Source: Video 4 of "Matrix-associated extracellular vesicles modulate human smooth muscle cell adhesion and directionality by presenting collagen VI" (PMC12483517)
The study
The authors grow primary human aortic smooth muscle cells on different matrices and ask what controls their secretion of small extracellular vesicles, and what those vesicles do to cell adhesion and migration. CD63 is a membrane protein of these vesicles and of the multivesicular bodies (MVBs) they come from.

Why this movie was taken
To try to see vesicle release directly in living cells. Cells express CD63-pHluorin, a pH-sensitive reporter that is dark in acidic MVBs and fluoresces when an MVB fuses with the plasma membrane. One greyscale panel, filmed about 24 h after transfection. The text says TIRF (signal near the cell-matrix interface), but a related figure legend says spinning-disk confocal. The printed clock runs from 0 to 136 sec; the frame interval is not stated. Scale bar 5 µm. The white arrows were added by the authors. No drug treatment is mentioned for this movie.

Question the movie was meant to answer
Where in the cell does CD63-pHluorin signal appear, and how does it change over time?

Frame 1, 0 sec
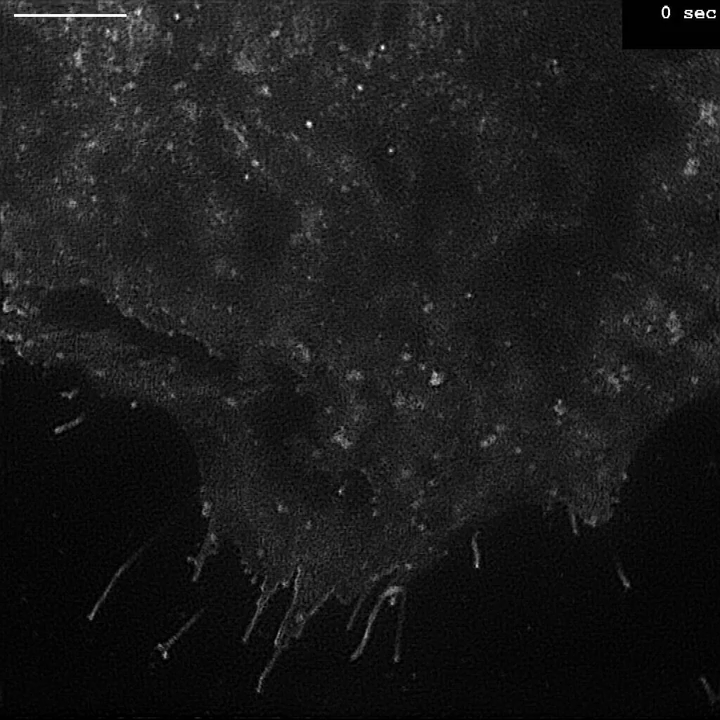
This vascular smooth muscle cell packs small vesicles inside multivesicular bodies (MVBs) and releases them when an MVB fuses with the plasma membrane. CD63 sits in the vesicles and the MVB membrane. The pHluorin tag is quenched in the acidic lumen and brightens when fusion opens it to neutral medium, so a sudden local flash would report fusion. A slower change could instead be CD63 spreading in the membrane, being taken back up, or leaving on vesicles. The movie asks where such events occur.

At the start the cell already carries exposed CD63: a dim sheet of signal marks its spread surface, with sharp puncta and irregular clusters across the body, and the curved free edge bears thin processes several micrometres long. CD63 therefore reaches the plasma membrane of these processes, which could be filopodia or retraction fibres; only their growth or shortening will tell. Some appear separate from the cell, perhaps because their bases lie outside the thin imaged layer or because they are remnants left on the matrix.

The puncta may be recent fusion sites, vesicles held at the surface, or endosomes not yet acidified. One frame cannot separate these, and no release has yet been seen.

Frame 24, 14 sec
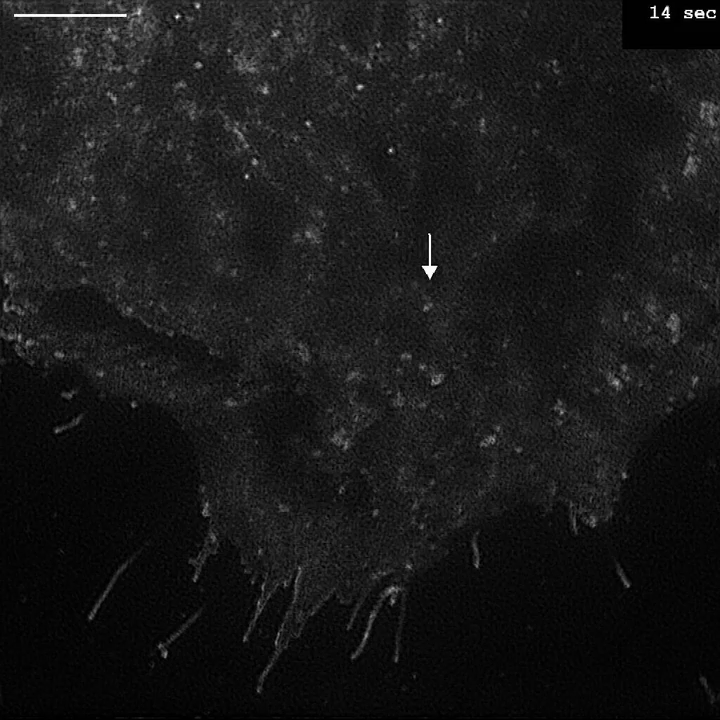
The cell probably releases an MVB's contents in the middle of its body, well behind the free edge. At the arrowed site, a faint CD63-pHluorin spot already present at the start flares at about 7 sec, is still a bright punctum at 9 sec, and has faded almost to its earlier level by 14 sec. The stripes across it at 7 sec suggest that the signal changed while that image was being collected. A fusion pore would do this by neutralising the lumen within a second or so. The fading could then be CD63 spreading in the plasma membrane, vesicles drifting away, or re-acidification. An already neutral endosome briefly entering the imaged layer would look similar, and the pre-existing spot keeps that possible.

Elsewhere most clusters stay in place, and a few sharp puncta dim. The edge processes neither grow nor shorten noticeably, so they are not rapidly extending filopodia, although 14 sec is too short to identify them.

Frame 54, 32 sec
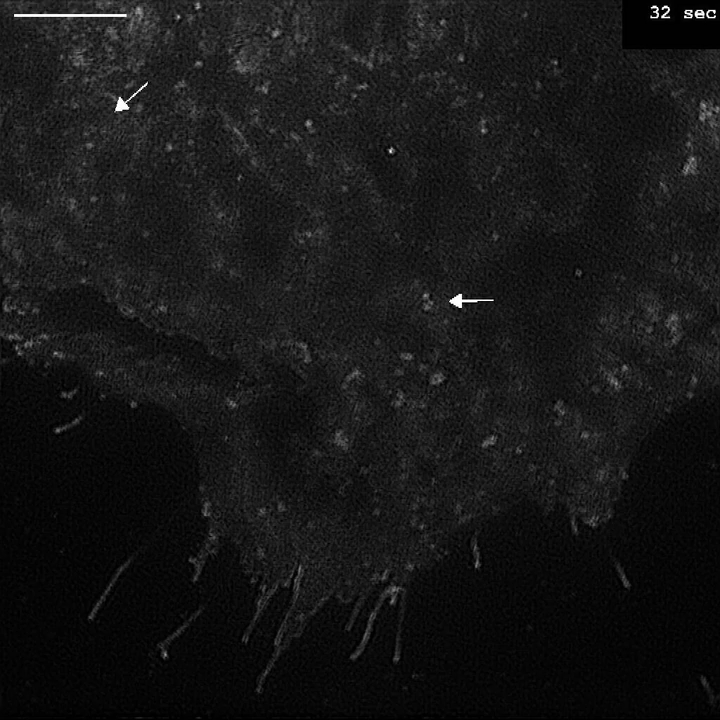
The cell probably releases CD63 again at almost the same place, within about half a micrometre of the first flare. The spot there stays faint until about 25 sec, is striped at 28 sec, as in the first event, and peaks at 30 sec as a bright double cluster with a faint haze about 1 µm across. By 32 sec the haze has largely gone and two or three distinct puncta remain, with about half the peak signal. The rise adds about as much CD63-pHluorin as the first flare, although it is shared among several puncta. A second MVB may have fused at a favoured site, or the first may have reopened a transient pore. The haze could be CD63 spreading in the membrane, and the puncta vesicles or CD63 patches held at the surface. A neutral endosome moving within or into the imaged layer could also give stripes and repeated brightening, so recurrence does not prove release.

A second site deeper in the cell body is now arrowed, but no distinct flash is visible there yet. Several sharp puncta nearby dim or disappear, through movement, uptake or bleaching. The edge processes keep their length, which favours anchored retraction fibres over active filopodia.

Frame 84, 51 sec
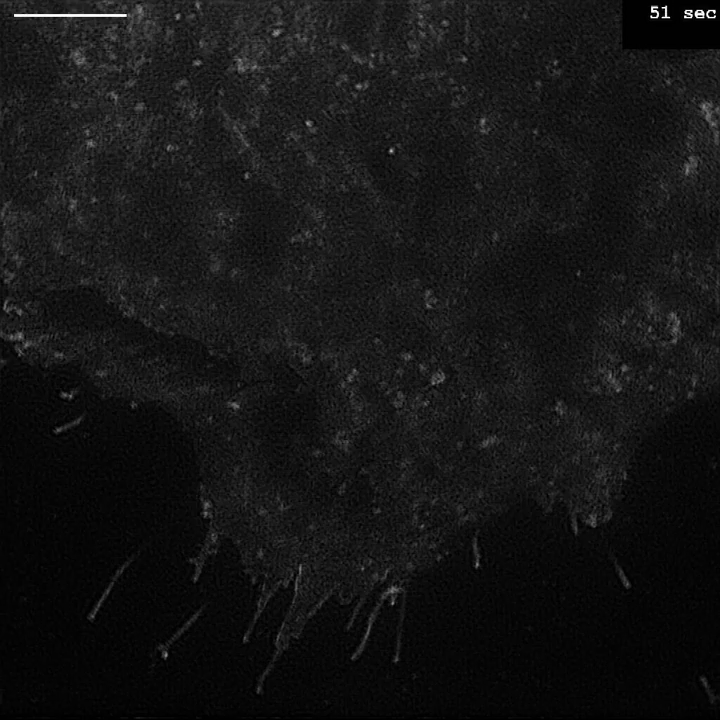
The cell probably fuses another MVB with its plasma membrane, this time at the second arrowed site, about 16 µm from the first and deeper in the cell body. No distinct spot stands out there through 37 sec. At 41 sec CD63-pHluorin flares, with stripes like those of the earlier events and a hazy surround. By 44 sec the bright core is gone and a dim haze a couple of micrometres wide remains, which weakens to faint puncta by 46 to 51 sec. Abrupt onset without an obvious earlier spot, then a haze outlasting the core, fits fusion followed by CD63 spreading in the membrane better than the first events did. An endosome passing through the imaged layer would less readily leave such a haze, but sparse sampling and blur cannot exclude it.

At the first site the cluster dims over about 10 sec, but a small faint group persists at 51 sec, perhaps vesicles or CD63 held at the surface. The edge processes keep their length, so neither apparent release site is linked to protrusion.

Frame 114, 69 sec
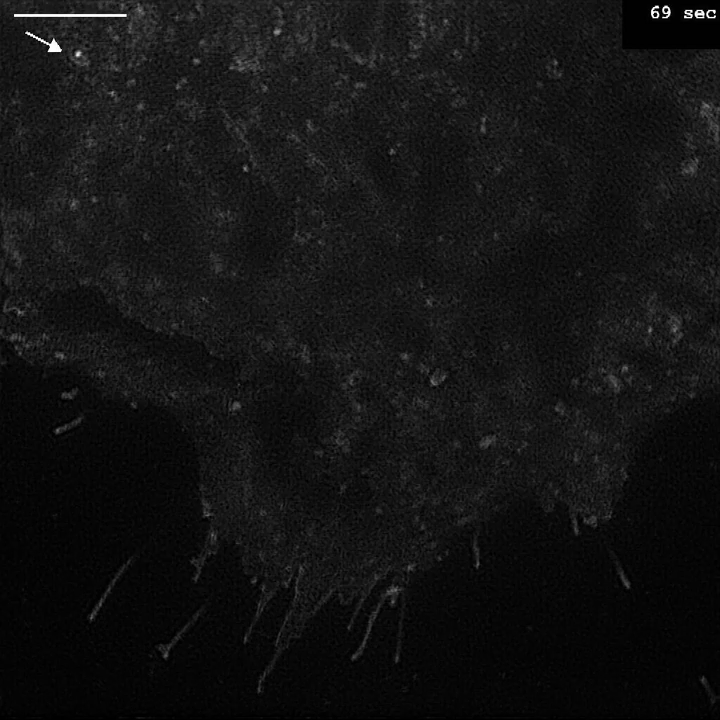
The cell may be opening another MVB, this time deep in its body, more than 10 µm from the nearest visible free edge. A loose CD63-pHluorin cluster about 1 µm wide already sits at this newly arrowed site from 51 to 62 sec. A compact punctum begins to stand out on one side of it at 65 sec, is fully bright by 67 sec, and holds that brightness to 69 sec. A rise over one or two successive images, about 2 to 4 sec, fits an acidic lumen being neutralised by a fusion pore. However, the signal around the punctum is the older cluster and has not widened, so no CD63 is seen spreading into the membrane. Retained vesicles at an opening would look like this, but so would a neutral endosome moving further into the imaged layer, and the earlier signal there keeps that possible.

Among the clusters nearer the front, several puncta fade while one persists as a small ring or cup. That is probably CD63 on the rim of a non-acidic compartment or on curved surface membrane, so steady signal need not mean recent release. The edge processes again keep their length, and no flash appears on them.

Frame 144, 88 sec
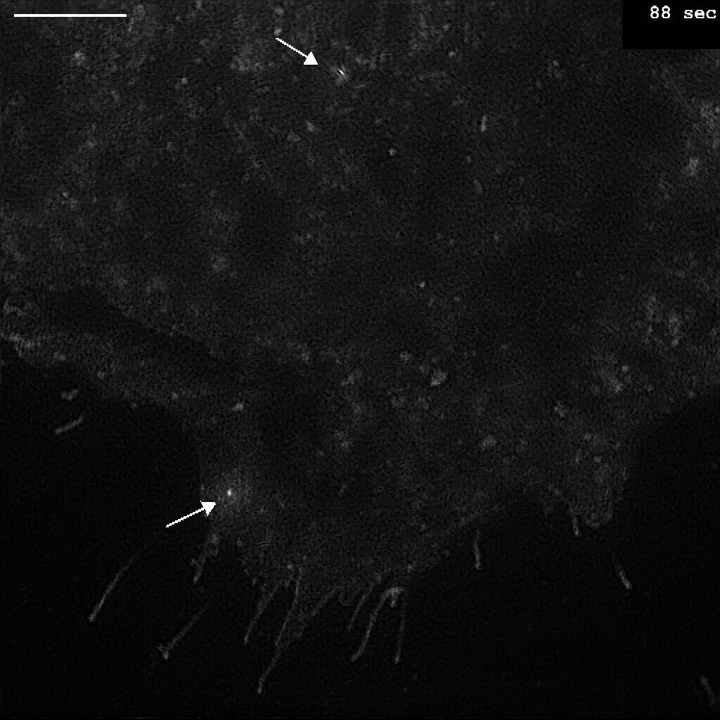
The cell probably fuses two more MVBs about 19 µm apart, and one of them lies only 1 to 1.5 µm behind the free edge, so apparent release is not confined to the deep cell body. Neither newly arrowed site shows a distinct spot at 83 sec. The near-edge site lights first, as a small striped spot at 85 sec, and by 88 sec has a sharp CD63-pHluorin punctum inside a haze roughly 3 µm wide. That sequence fits an MVB neutralised first, with vesicles or CD63 still at the opening while other CD63 spreads through the plasma membrane; blur from a bright source could add to the haze. The deeper site appears only at 88 sec, weaker and striped, so its signal probably changed during image collection, and a moving endosome remains possible.

At the previous site, the punctum stays bright at 71 sec, then dims by 74 to 78 sec, leaving a faint cluster without obvious wide spread. Some CD63 may be held there. About 1 µm from the first flare site in mid-body, another compact punctum emerges without a flash from about 76 sec and brightens gradually, perhaps a compartment or vesicles settling at the surface. The edge processes keep their length, including those beside the new flash.

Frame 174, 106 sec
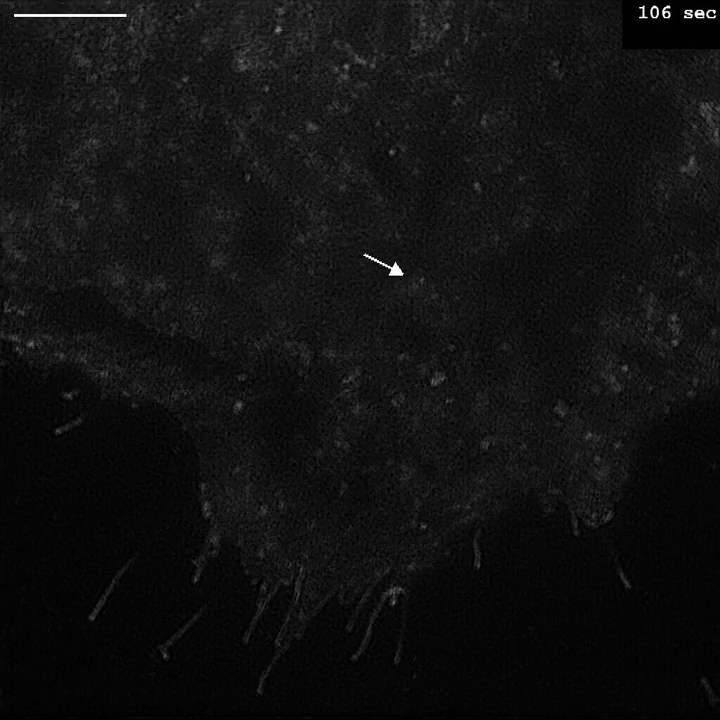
The cell shows a new, brief CD63-pHluorin flash in mid-body, probably from a compartment already held at the surface. The newly arrowed punctum, roughly 10 µm from the nearest free edge, is steady from 90 to 101 sec, about doubles in signal with strong stripes at 104 sec, and by 106 sec has given way to a faint haze about 1 µm wide. A docked MVB opening fully and spreading its CD63 would do this, but the punctum already glowed, so its lumen was not fully acidic, or it marked earlier release. An endosome moving within the imaged layer and then leaving could also brighten and stripe it, though the haze is less expected.

The near-edge site behaves as MVB fusion predicts. Its wide haze is weaker by 90 to 92 sec and hard to tell from the surrounding membrane by 97 sec, while a dimmer punctum stays until about 97 sec and is almost gone by 101 sec. The haze was probably CD63 diluting through the membrane, and the punctum vesicles or CD63 held at the opening, later detached, taken up or re-acidified.

The deeper site falls to about half its peak by 92 sec, then keeps a group of puncta through 106 sec. Retained vesicles would explain this: in HeLa cells CD63-pHluorin fusion signals last about 107 sec on average, against 2 sec for the membrane protein VAMP2 (PMC5839777). An unarrowed striped patch also appears for one image at 94 sec in the left cell body, beside existing puncta; fusion and movement both fit. The edge processes keep their length.

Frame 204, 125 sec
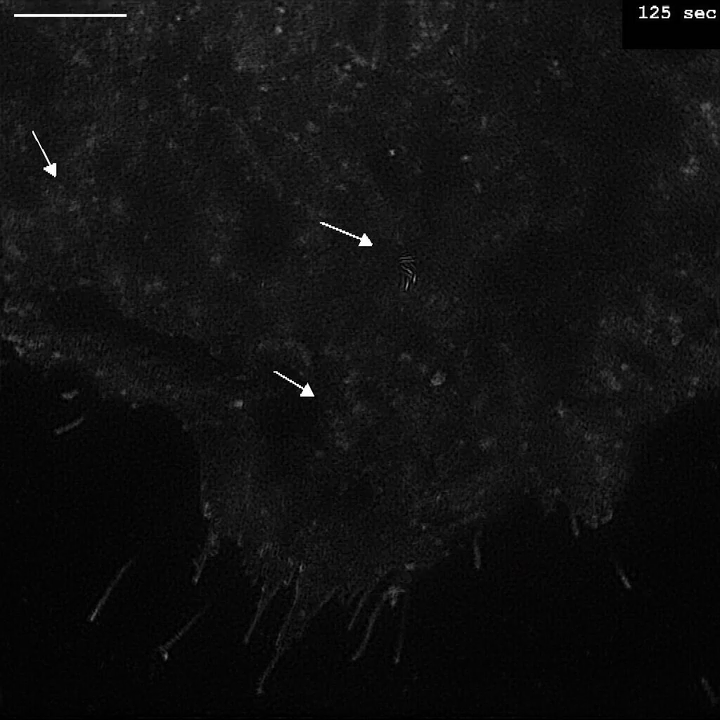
The cell is probably either moving a neutral, CD63-carrying compartment through its central cytoplasm or opening an MVB there. Faint striped CD63-pHluorin appears at 118 sec. A small striped spot follows about 2 µm away at 120 sec, less than half a micrometre from where the 104 sec flash occurred. By 122 sec a much brighter, two-lobed striped patch lies about 0.6 µm from that spot, and at 125 sec it is still there, elongated to about 1.5 µm. If these are one object, it moved at about 1 µm/s at first, a speed known for motor-driven endosomes on microtubules, and then slowed. They could also be separate organelles, the last fusing near the 104 sec site, but no haze has spread yet.

The stripes look like those left when one image is built from several exposures and the object moves or changes between them; structured-illumination reconstructions, for example, assume a static scene (PMC11621023). They therefore mark rapid change but do not separate fusion from movement. A haze, as at the near-edge site, is better evidence of membrane spread.

The two other newly arrowed sites show no distinct flash. The small ring persists, and the edge processes keep their length.

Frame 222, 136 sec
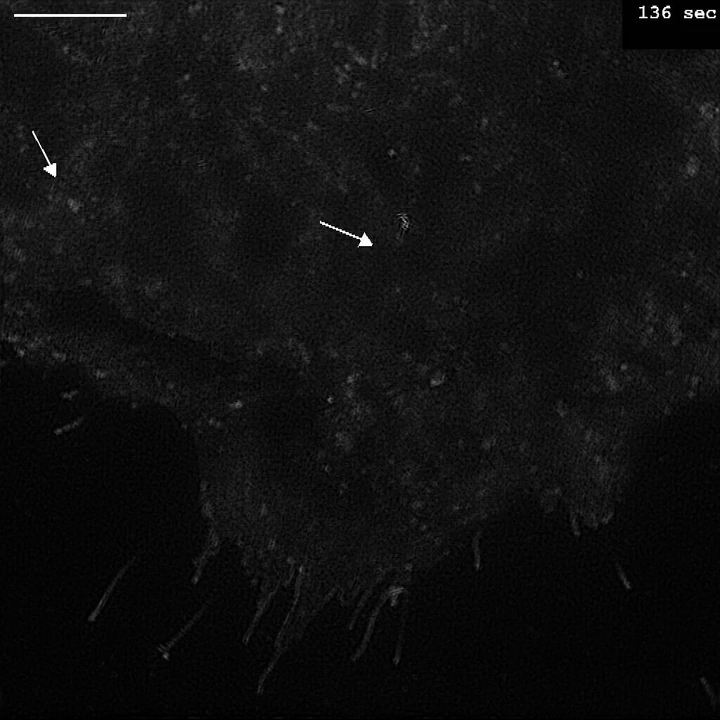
The cell now shows two different CD63 behaviours. In the central cytoplasm it is probably carrying a neutral compartment along the cytoskeleton. The spot covers roughly 1.4 µm in 2 s, pauses until about 131 sec, then moves almost 1 µm further from the front and stays compact, with no spreading haze. Stop-and-go movement makes my earlier alternative of an MVB opening there less likely, although separate organelles lighting up in turn are not excluded.

At the left arrowed site, about 7 µm behind the edge, the cell more probably fuses an MVB. A broad, striped CD63-pHluorin patch with a hazy surround flares at 127 sec beside a faint punctum that was already there at 125 sec. By 129 to 131 sec the wide patch has narrowed to one or two bright puncta at the older punctum, and they dim by 136 sec but stay brighter than before. Some CD63 may thus have spread while some, or vesicles, stayed at the surface. The older punctum and the unarrowed striped patch within 1 µm of here at 94 sec also allow a repeatedly used release site, or a neutral endosome moving through.

The third site gains a sharp punctum at 127 sec that dims after 129 sec but persists without haze, so fusion or an arriving endosome would fit. The edge processes keep their length throughout and show no flash.

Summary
This smooth muscle cell stores small vesicles in acidic MVBs, where CD63-pHluorin is quenched; fusion with the plasma membrane should neutralise the lumen and restore fluorescence. Already at 0 sec, exposed CD63 marks the cell surface, clusters in the body and thin edge processes. Brief brightenings then appear at scattered places: mid-body at 7 sec and nearly the same spot at 28–30 sec, deeper at 41 and 65–67 sec, close behind the free edge at 85–88 sec and again deeper at 88 sec, mid-body at 104 sec, and about 7 µm behind the edge at 127 sec. The 41 and 85–88 sec (near-edge) events fit fusion best, because a bright core and a haze appear where no distinct spot stood before, then fade. The 104 and 127 sec flares also have haze, but arise on or beside a punctum already present. From 118 sec a striped central spot seems to move in steps, probably a neutral compartment being transported. The edge processes keep their length. Background signal declines overall, probably at least partly by bleaching, so slow dimming alone does not show uptake.

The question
The movie answers this partly. CD63-pHluorin appears across the cell surface, in clusters throughout the body and along edge processes (0 sec). New, transient signal arises in the body and within 1 to 1.5 µm of the free edge, but no flash is seen on the processes. Signals rise between successive images, about 2.3 sec apart. Some are nearly lost within seconds, as at 41–46, 85–101 and 104–108 sec; others fade only partly, as at 127–136 sec. At the deeper 88 sec site a group of puncta outlasts the flash to the end of the movie, and a small ring also persists. The 118–136 sec signal changes position instead. Where it appears is therefore clear; that each flash is MVB fusion is not, because neutral endosomes also glow. Released vesicles are not resolved, so release is inferred.

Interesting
1. Two CD63 pools clear at different rates near the edge: the haze is lost by about 97 sec, the punctum by about 101 sec, while puncta at the deeper 88 sec site remain for at least 48 sec. The haze may be CD63 spreading in the membrane, the puncta vesicles held at the surface. In HeLa cells CD63-pHluorin fusion signals last about 107 sec on average and those of the membrane protein VAMP2 about 2 sec (PMC5839777), which fits such a split. Moderate confidence. Test with faster TIRF, a second vesicle cargo and brief acid washes, which should quench surface-exposed signal.

2. In mid-body, a punctum stays in place for over 25 sec, then about doubles in signal at 104 sec and leaves a haze that is almost gone by 108 sec. It may be a docked, partly neutral MVB that opens fully, although axial movement could mimic the flash. Low to moderate confidence. Test with faster imaging and a pH-insensitive second tag.

3. A CD63-bearing compartment apparently moves while fluorescent (118–136 sec), suggesting a neutral endosome, perhaps recently internalised. Low to moderate confidence, since separate organelles could light up in turn. Test with faster imaging, nocodazole and an endocytic tracer.

4. CD63-positive processes, some apparently detached, keep their length for 136 sec. They could be anchored retraction fibres or membrane left on matrix; in migrating HT1080 cells, CD63-positive vesicle deposits are found along retraction fibres (PMC7190671). Moderate confidence that they are not rapidly extending; low on identity. Test with hours-long imaging, actin and integrin markers, and a membrane dye to find hidden connections.

